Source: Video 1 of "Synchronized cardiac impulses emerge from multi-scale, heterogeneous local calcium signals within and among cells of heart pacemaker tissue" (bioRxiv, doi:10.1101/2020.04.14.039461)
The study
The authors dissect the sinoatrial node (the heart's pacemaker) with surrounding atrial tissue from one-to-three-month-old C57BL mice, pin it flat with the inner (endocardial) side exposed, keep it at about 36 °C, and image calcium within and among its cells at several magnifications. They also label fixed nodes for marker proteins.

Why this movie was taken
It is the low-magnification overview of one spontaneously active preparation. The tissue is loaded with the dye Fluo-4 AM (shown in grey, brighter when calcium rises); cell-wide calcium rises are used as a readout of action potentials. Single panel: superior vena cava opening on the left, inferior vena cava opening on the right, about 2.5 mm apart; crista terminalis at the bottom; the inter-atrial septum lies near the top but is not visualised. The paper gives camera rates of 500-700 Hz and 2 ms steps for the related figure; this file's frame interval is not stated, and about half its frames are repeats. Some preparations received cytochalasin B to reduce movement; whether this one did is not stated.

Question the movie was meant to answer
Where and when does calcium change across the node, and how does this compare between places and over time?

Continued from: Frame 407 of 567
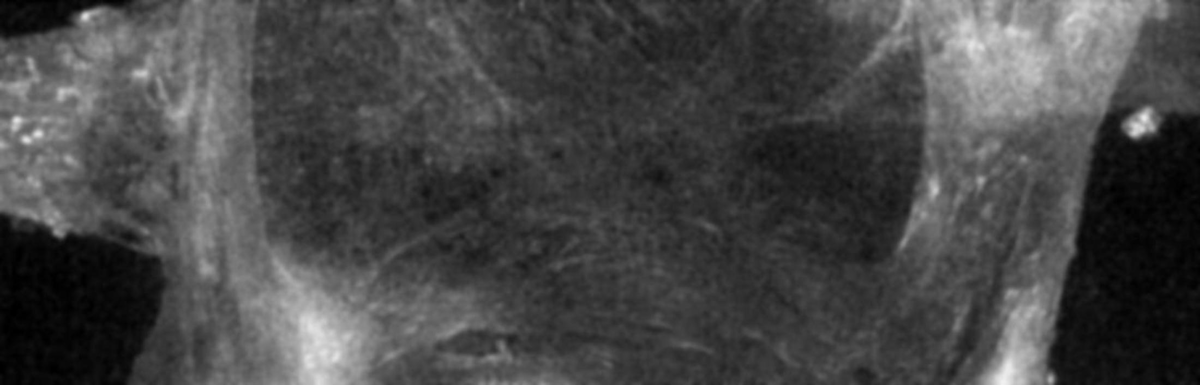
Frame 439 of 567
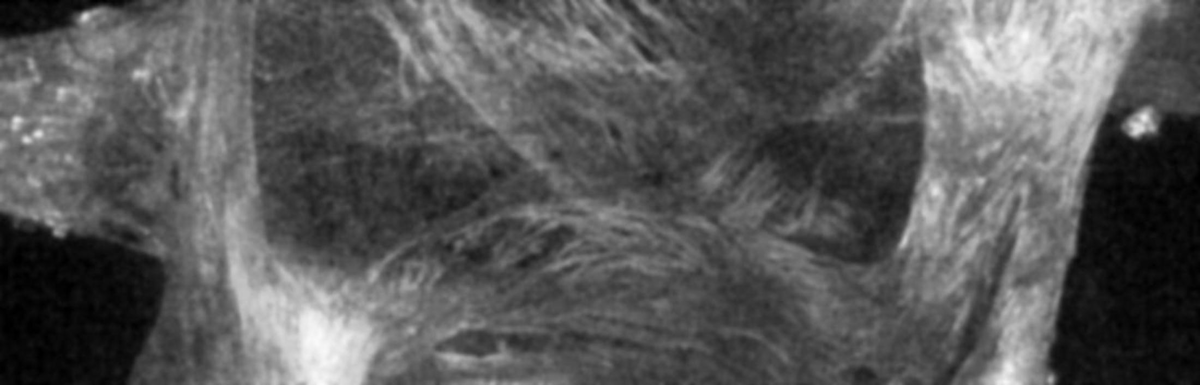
The node rests and fires a ninth beat. The nodal cluster in the dark intercaval area brightens about six frames before the crista's superior end, whose rise extends to the adjoining base of the superior caval border. The crista-side strands follow the crista by about two frames. The diagonal septal bundle, which fired together with the crista on the first beats, now trails it by about three frames, so the activation pattern has changed while the leading site and beat interval have not. Slower conduction on the septal route, or a shift among the node's exits to the atrium, would explain this. A slow calcium rise in the bundle would not, because its own upstroke stays steep. In other mouse preparations early activation also lies in the intercaval region [PMC6698704].

The inferior caval wall and comb follow at their usual delays, with the wall entered first beside the crista and its mottled outer patch again rising little. The fine fibres beside the superior vena cava rise late, with the septum. Calcium is now falling; the septal bundles keep more of their peak than the strands, reversing the order of the first beats.

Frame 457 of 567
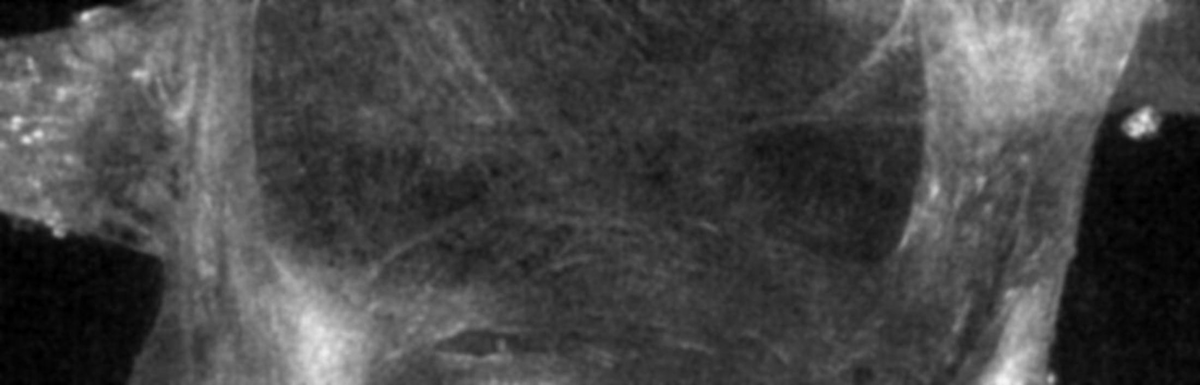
The node clears calcium from the ninth beat and does not fire again, so this is another recovery into the next rest. The fall is steep at first and then slows, consistent with SERCA and sodium-calcium exchange working on a shrinking load. The crista-side strands, the comb and then the septal bundles pass half recovery within about two frames of each other, in the order in which they fired. The septal-side inferior wall is last. Thin arcs left along the strands are mainly resting fluorescence.

The diagonal septal bundle recovers slightly unevenly: its end nearest the crista fades first, while two parallel strands toward the superior vena cava persist and only weaken. Resting fluorescence probably dominates in those strands.

In the inferior caval wall, the outer margin loses its streaks and the straight border returns. The dark cleft loses contrast as tissue beside it dims, including part of the mottled patch. That patch therefore holds some responsive cells, as its small rise suggested, and the cleft looks like a poorly responding gap between them. No local pacemaker release is resolved.

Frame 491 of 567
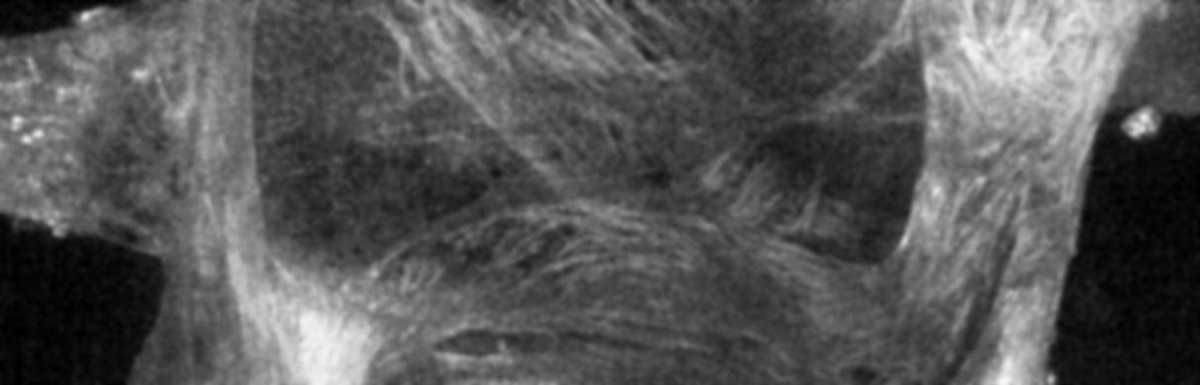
The node rests and fires a tenth beat, about 51 frames after the ninth, with the nodal cluster again brightening first, about five frames before the crista's superior end. The adjoining caval border and crista-side strands follow the crista within about two frames. The diagonal septal bundle lags by about three and a half frames, the longest delay so far. The end nearest the crista is now slightly ahead of the end toward the superior vena cava, the reverse of the first beats. Excitation therefore probably enters the bundle from the crista side now, after a pause of about a frame at the contact with the active strands, while the superior route contributes little. Poor coupling at that contact could explain the pause.

The inferior caval wall and comb keep their delays of about three to three and a half frames, so the septum now fires after them or with them. The wall's inner cells slightly precede its outer margin, consistent with outward gap-junction spread. Calcium is now falling everywhere through SERCA and sodium-calcium exchange, probably, and the septal bundles retain more of their peak than the strands.

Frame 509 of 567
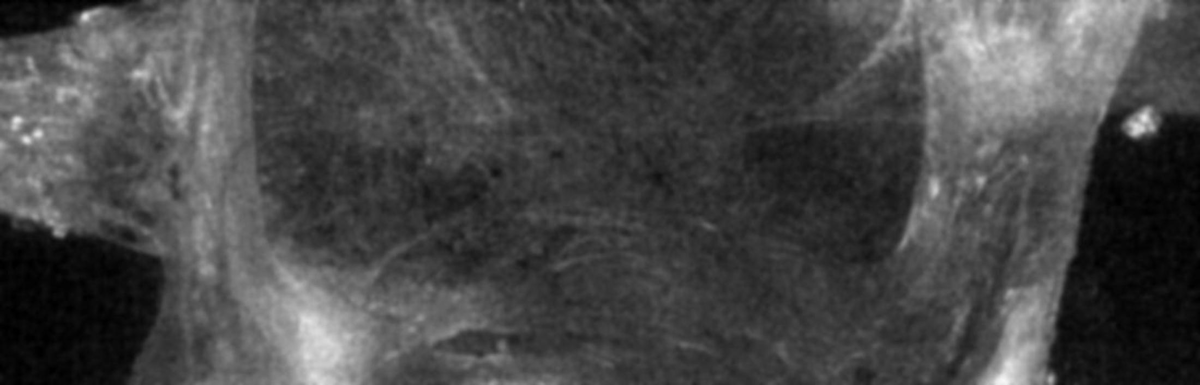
The node clears calcium from the tenth beat without firing again. Most of the fall comes early and then slows, as SERCA and sodium-calcium exchange probably bring calcium back toward its diastolic level. The crista-side strands and comb pass half recovery before the septal bundles, as expected now that the septum fires later, and the septal-side inferior wall is again last.

The strands thin to a few arcs that change little late on, and fine strands were already visible there at rest in frame 1. Resting fluorescence therefore accounts for most of what lasts.

In the inferior caval wall, fanned fibres on the septal side melt into a smooth glow and the outer margin loses its streaks, while small spots and thin strands beside the cleft stay fixed. The first two look like transients ending, the rest like steady dye signal. No local pacemaker release is resolved at this magnification, which does not exclude it.

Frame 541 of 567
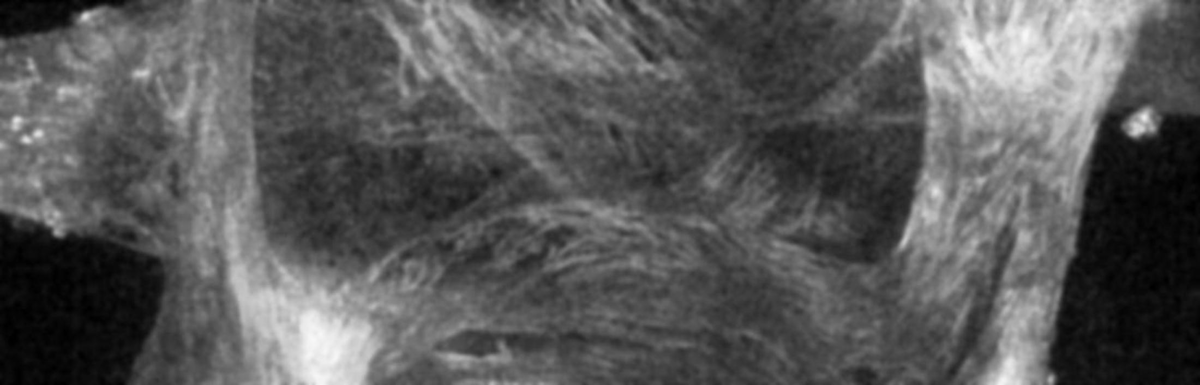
The node rests and fires an eleventh beat, again about 51 frames after the last, so pacing stays regular. The nodal cluster brightens about six frames before the crista's superior end, the faint strip at the superior end of the crista-side strands follows, and then the crista, the adjoining caval border and the strands rise. The septal bundles are last among the large bundles: the diagonal bundle trails the crista by nearly four frames and again rises slightly earlier at its crista end. The fine fibres beside the superior vena cava rise later still. The cluster's lead and the crista-to-inferior-wall delay have stayed nearly constant, so the conduction change is confined to the septal side.

In the inferior caval wall, inner cells are slightly ahead of the outer margin, which then brightens strongly. Its long active cells stop at the same ragged edge of the mottled patch, which again rises little. A fixed edge favours a structural difference, such as fewer or deeper myocytes, over beat-to-beat conduction failure.

Calcium is now falling everywhere, probably through SERCA and sodium-calcium exchange, with the septal bundles behind the strands.

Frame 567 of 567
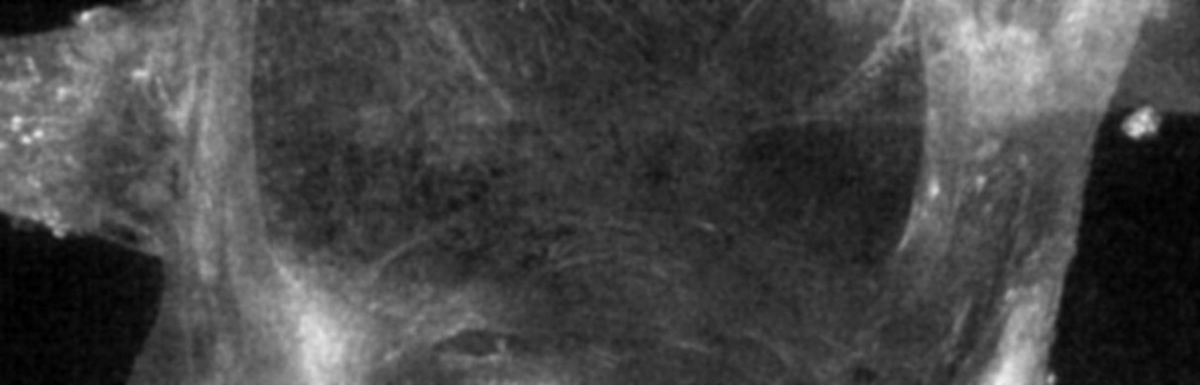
The node clears calcium from the eleventh beat, and the movie ends in recovery with no twelfth activation. Calcium falls steeply at first, then creeps down, as SERCA and sodium-calcium exchange probably return it toward the diastolic level. Every region is close to its diastolic level by the end, so the arcs left along the crista-side strands are resting fluorescence. In the inferior caval wall, the outer margin's long cells fade and the straight border returns, while small spots stay fixed, like steady dye signal.

Across eleven beats the same small cluster in the dark intercaval area brightens first, four to six frames before the crista's superior end, so the leading site and the rate are stable. Spread along the crista to the comb and inferior wall is stable too. Spread to the septum is not: its delay behind the crista grew from almost nothing to nearly four frames. Local releases between beats may be too small to resolve at this magnification.

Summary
The sinoatrial node paces itself: from other work, HCN channels, sodium-calcium exchange and small reticulum releases bring pacemaker cells to threshold, and gap junctions pass excitation on to atrial muscle. Here the preparation fires eleven beats. Calcium in the crista's superior end reaches half its rise near frames 19, 70, 116, 167, 218, 269, 319, 370, 421, 471 and 523. Intervals are about 51 frames, except 46 between beats two and three and 49 between six and seven; the unstated frame interval prevents conversion to seconds.

Every beat starts in a small cluster of cells, about 0.3 by 0.1 mm, in the dark intercaval area between the superior crista and the diagonal septal bundle. Its calcium rises gradually, four to six frames before the superior crista. The crista-side strands follow the crista by about two frames, and the inferior caval wall and comb by about three. The septal side changes: the diagonal bundle fires with the crista on the first beats but nearly four frames after it on the last. Calcium then falls more slowly everywhere, probably through SERCA and sodium-calcium exchange, and the wall returns to a similar dim state with the same fixed bright strands, so that pattern is mostly resting fluorescence.

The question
The movie answers this largely. Cell-wide rises recur at a nearly constant interval and involve the same regions each beat. They begin in the intercaval cluster, probably the leading pacemaker site, and spread to the superior crista, then along it to the inferior wall, which is entered beside the crista. The first step covers about half a millimetre in about five frames and the second about 2.5 mm in three, as expected if nodal tissue conducts much more slowly than atrial muscle. Over time the leading site and the crista route stay constant while the septal delay grows. Regions also differ in transient length: the fine fibres beside the superior vena cava are briefest and the septal-side inferior wall longer than the strands or septum, while the superior caval flap barely changes. Individual pacemaker cells, calibrated calcium and local releases between beats remain unresolved.

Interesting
1. The septum progressively loses step. The diagonal bundle's delay behind the crista grows from 0.1 to 3.7 frames over eleven beats, and its direction reverses: its superior end leads at first, its crista end slightly at the last. A second route to the septum may be slowing, leaving the crista route to take over. Optical mapping elsewhere suggests that the node couples to atrium at a few discrete exits [PMC5584965]. Confidence is high for the delay, moderate for the reversal, low for the cause. Longer voltage mapping with connexin labelling, and a cut or cooling of either route, would test it.

2. The leading cluster lies in tissue that looks almost inactive, because its rise is small and slow beside the bright crista. Confidence is high that it comes first on each beat, and low as to whether its early rise is a cell-wide transient or summed local releases. Higher-magnification imaging with HCN4 labelling of the same spot would separate these.

3. Beats two and three are about 9% closer together than most. This could be a brief rate change, but the leading site did not move, and missing frames during the recovery could also produce it. Confidence is low that it is biological. Original timestamps and a simultaneous electrogram would settle this.

